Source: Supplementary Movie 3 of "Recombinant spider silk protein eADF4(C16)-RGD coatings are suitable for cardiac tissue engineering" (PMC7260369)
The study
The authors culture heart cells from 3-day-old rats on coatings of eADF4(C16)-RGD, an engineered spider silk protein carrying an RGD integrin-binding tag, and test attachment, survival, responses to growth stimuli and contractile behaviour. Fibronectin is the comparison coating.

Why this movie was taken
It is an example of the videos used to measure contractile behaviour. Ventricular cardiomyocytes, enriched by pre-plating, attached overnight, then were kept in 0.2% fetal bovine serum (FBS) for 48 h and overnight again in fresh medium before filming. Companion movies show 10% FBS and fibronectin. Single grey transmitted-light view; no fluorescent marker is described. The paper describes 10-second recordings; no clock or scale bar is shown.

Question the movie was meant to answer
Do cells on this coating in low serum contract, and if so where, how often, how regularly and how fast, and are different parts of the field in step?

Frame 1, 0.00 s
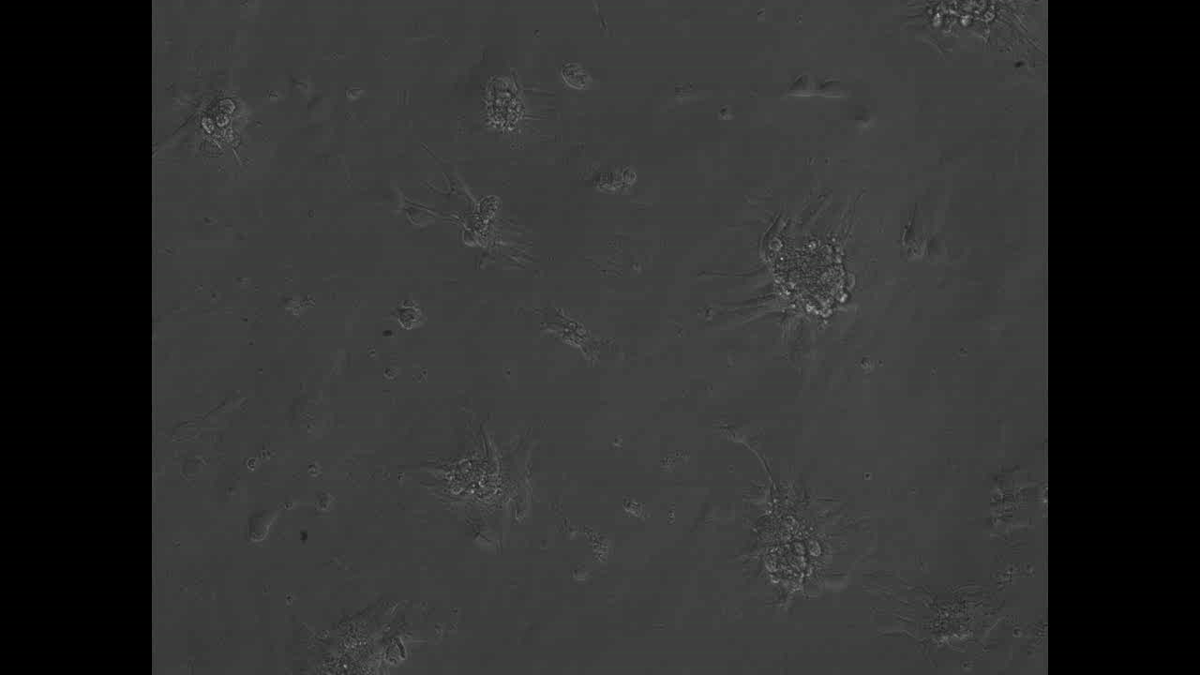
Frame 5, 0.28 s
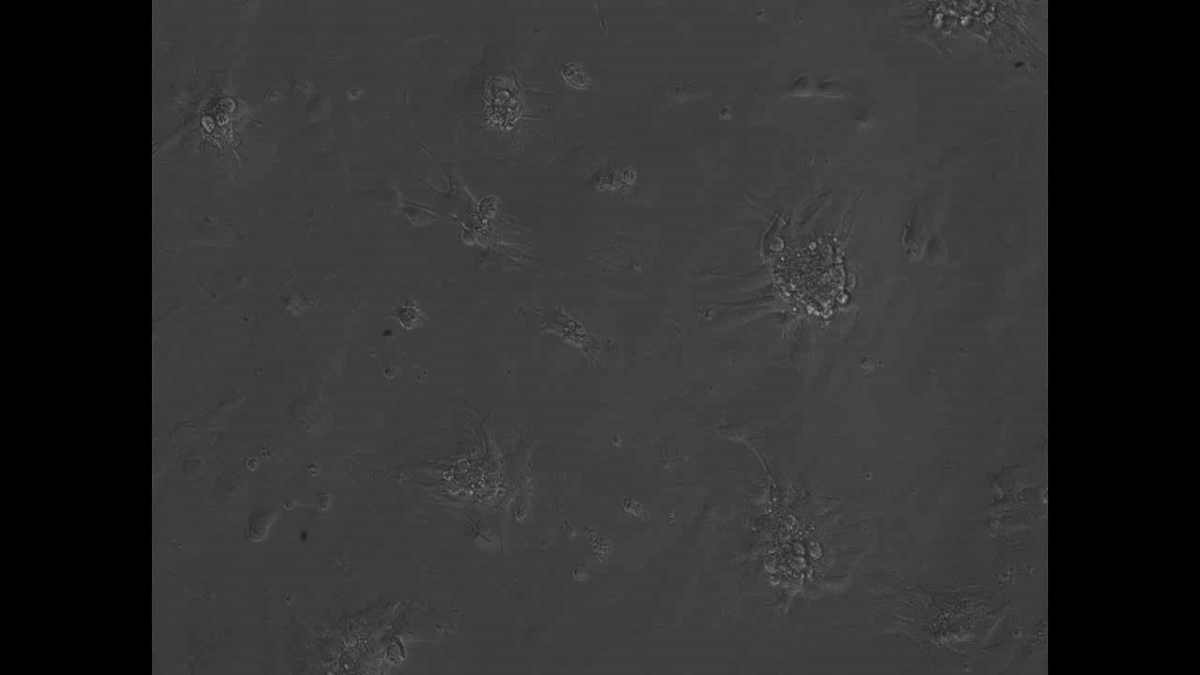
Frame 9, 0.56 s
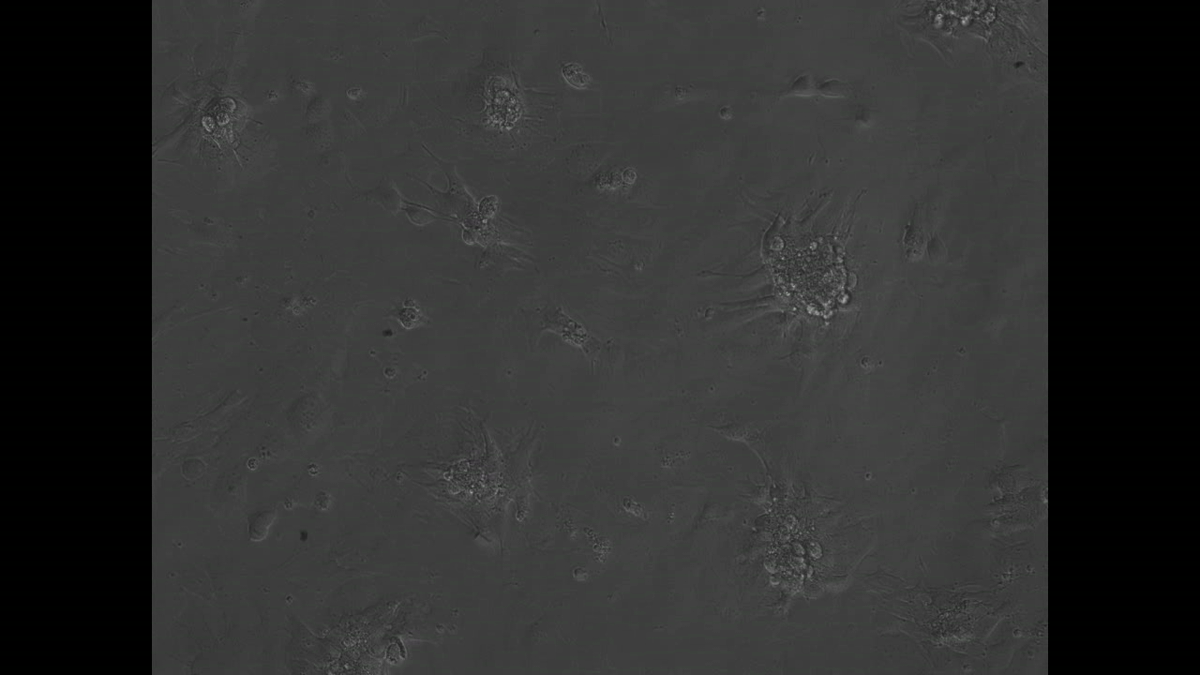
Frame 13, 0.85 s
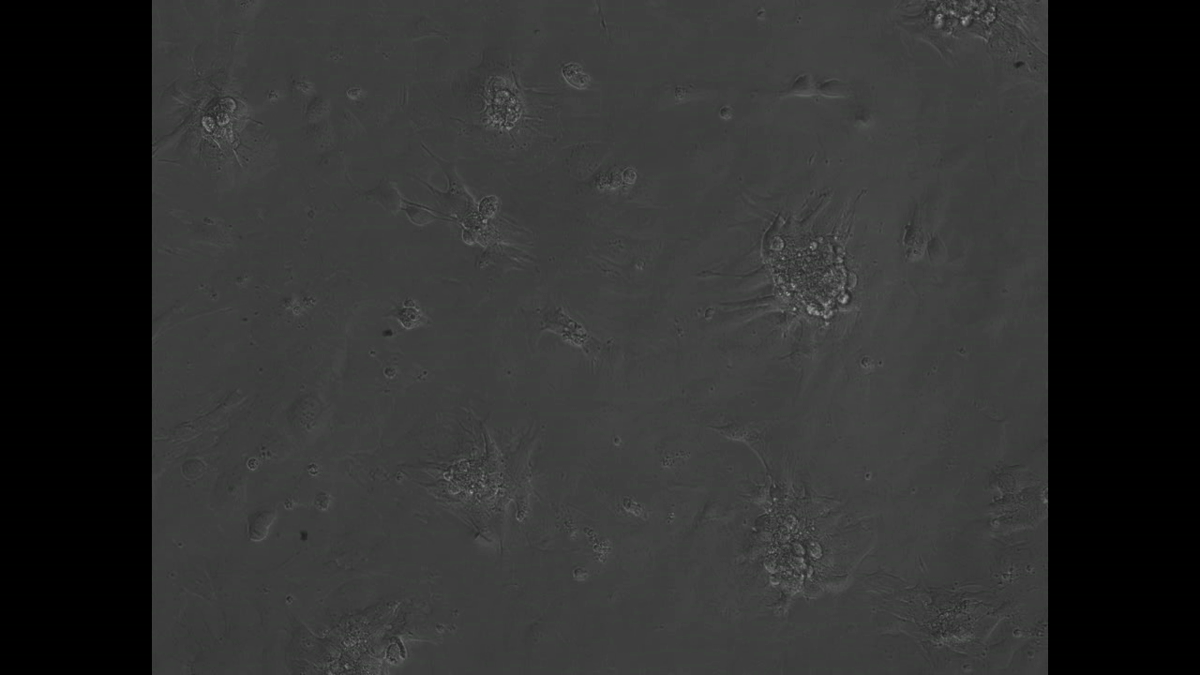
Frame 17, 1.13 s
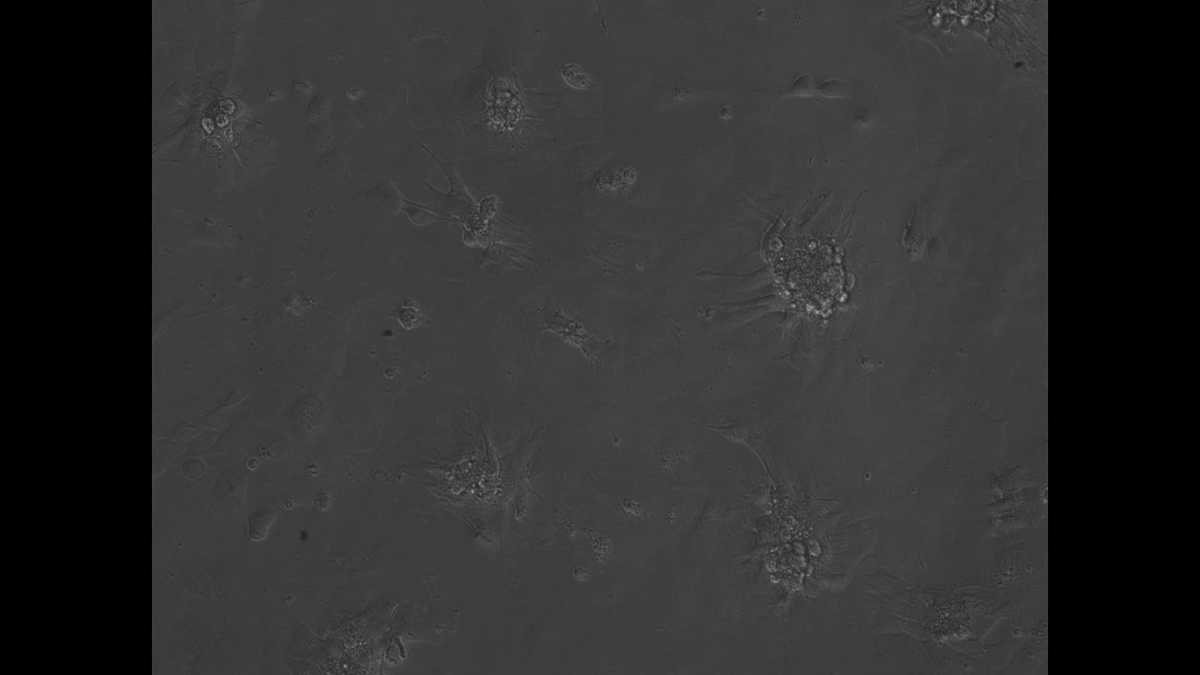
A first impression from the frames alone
Separate cardiomyocyte islands share one rhythm with no visible muscle bridge. Seen and measured in the notes: all beating groups contract within about 0.05 s of each other in every one of ten beats, at a mean interval of 1.10 s. No contracting strand crosses the gaps. Established: gap junctions synchronise touching cardiomyocytes, and non-muscle cells can pass current between them in other cultures. Inference: the very faint flat cells between the islands may form an electrically conducting network. Strain carried through the coating is a weaker alternative if the substrate under it is stiff. An outside pacing stimulus would also give this pattern; none is described in the background. The background asks whether regions are in step, but not how islands that do not touch could be.

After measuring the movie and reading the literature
Separate heart-cell islands share each beat, slightly delayed
Clumps of rat heart cells that look separate on a spider-silk coating contract on the same beats with small ordered delays, probably because a faint sheet of flat cells between them, of unproven type, passes the signal along.

The mechanism is untested: these fields have no voltage, calcium or cell-type imaging, and my own test for delays concentrated in the gaps was weak. What can be seen is a shared beat.

In the main movie 12 of 13 moving areas contract together about every 1.10 s; the other looks like debris. Blank patches, a flat cell and a small clump do not beat. The islands are not perfectly simultaneous. Lower islands lead by about 25 ms and the upper-left ones trail by about 25 ms; in 4 of 8 beats the spread passes 50 ms. All these lags are below one frame, though their order repeats, less tightly at a lower onset threshold. A scanning-shutter artefact is unlikely.

The space between islands is not bare silk. It holds a thin, nearly continuous sheet of flat cells. The movie is probably the 10% serum example: MOESM3 is another file and matches Fig. 6c, and the main movie's interval matches the pooled 10% value, though MOESM3's rate does not fit every pooled plot.

MOESM3 is the stronger case. The paper uses it to say that distant clusters are out of step. There, 13 of 13 beating islands share all three beats. Left islands lead in beats 1 and 2 and upper-right islands lead in beat 3. Of 80 well-separated island pairs, 74 reverse order, and 79 of 80 or 71 of 78 at other thresholds. That fits one travelling beat with a moving origin, and not independent clocks or fixed differences in contraction speed. It rests on a single reversed beat.

What carries it? The flat sheet is the likely path, but its identity is open. Fibroblasts can link myocyte blocks with delays of this size (PMC5929561; PMC3123623). Against a mainly fibroblast path, Figs 4b and 5b show spread actinin-positive cells on this coating in 10% serum, filaments join two islands in MOESM3, and delays at gaps were only modestly larger than inside islands. Strain is less likely on a rigid support, although it can synchronise spheroids elsewhere (PMC8313529). Six extra local contractions in 4 of 13 islands give mixed evidence: four trigger nothing, two come just before a field beat.

The first reader was right that islands share a rhythm, too strict on timing, wrong about bare silk and only partly supported on mechanism. Conduction through heart non-myocytes is known. What remains new is that the paper's asynchrony is delayed sharing of one beat, whose direction reversed once. Staining the gaps for actinin and connexin 43, with calcium imaging and a gap-junction blocker, would decide the carrier.

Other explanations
(a) Thin cardiomyocytes or processes in the gaps, about 35%. For: Figs 4b and 5b show spread, almost confluent actinin-positive cells on this coating in 10% FBS; filaments join two upper-left islands in MOESM3; delays do not clearly concentrate at gaps. Against: no beat-active strand spans most gaps in the motion maps and one marked flat cell does not beat, though thin myocytes may move too little to see.
(b) Strain through the coating, about 8%. For: spheroids without contact can synchronise through a movable common surface (PMC8313529). Against: a dried film on a rigid support. In MOESM3, 4 of 13 islands show 6 extra local contractions (0.15-0.53 of beat size at island level); 4 of 6 (3.17, 5.92, 9.30, 9.44 s) are not followed by a field beat within 0.5 s, but 2 of 6 (3.80, 6.69 s) come about 0.3 s before one. A small local twitch is also a weaker stimulus than a full beat, so this is weak evidence. The 0.42 s event was dropped as possible codec settling.
(c) External pacing, about 3%: none in Methods; MOESM3 intervals are 2.55 and 3.02 s with a moving origin. In the main movie the regular rhythm alone would not exclude it.
(d) Independent islands with the same rate, about 1%.
(e) Other, such as a layer out of focus, about 3%.

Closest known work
PMC5929561 (opened, passages): nearest. Cardiac spheroids linked by a fibroblast spheroid; action potentials cross in 26 of 35 with 102 ms delay v 6 ms. Same: myocyte masses linked with delay through non-myocytes. Differs: engineered 3D tissue, stimulated, voltage imaged, carrier known.
PMC3123623 (opened, passages): myocytes joined by one or two fibroblasts, delays about 3 and 11 ms, synchrony sometimes lost. Differs: built contacts, electrical recording.
PMC5877727 (review, opened, passages): cites conduction across fibroblast inserts up to 300 um (Gaudesius 2003; original not found or read).
PMC8313529 (opened, passages): two spheroids synchronise through a shared movable surface without contact; the mechanical rival.
Left as new: shared, ordered beats among spontaneous islands on spider silk, and the reversal in the Fig. 6c field. Not found in the searches made.

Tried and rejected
Rolling shutter: unlikely. Clear delay steps at gaps: not supported by the matched-distance test, withdrawn. Gap-motion null in a check was invalid (fraction 1.0); only the map outline is used. Two slow irregular areas in MOESM3 at (762,159) and (1177,373) have no beats and were excluded as probable debris without close viewing. An earlier twitch size of about 70% came from a single tile; at island level it is 53%. Conduction speed is not claimed because there is no scale bar. Stills of the twitches are too subtle to judge. A serum effect on delay was dropped.

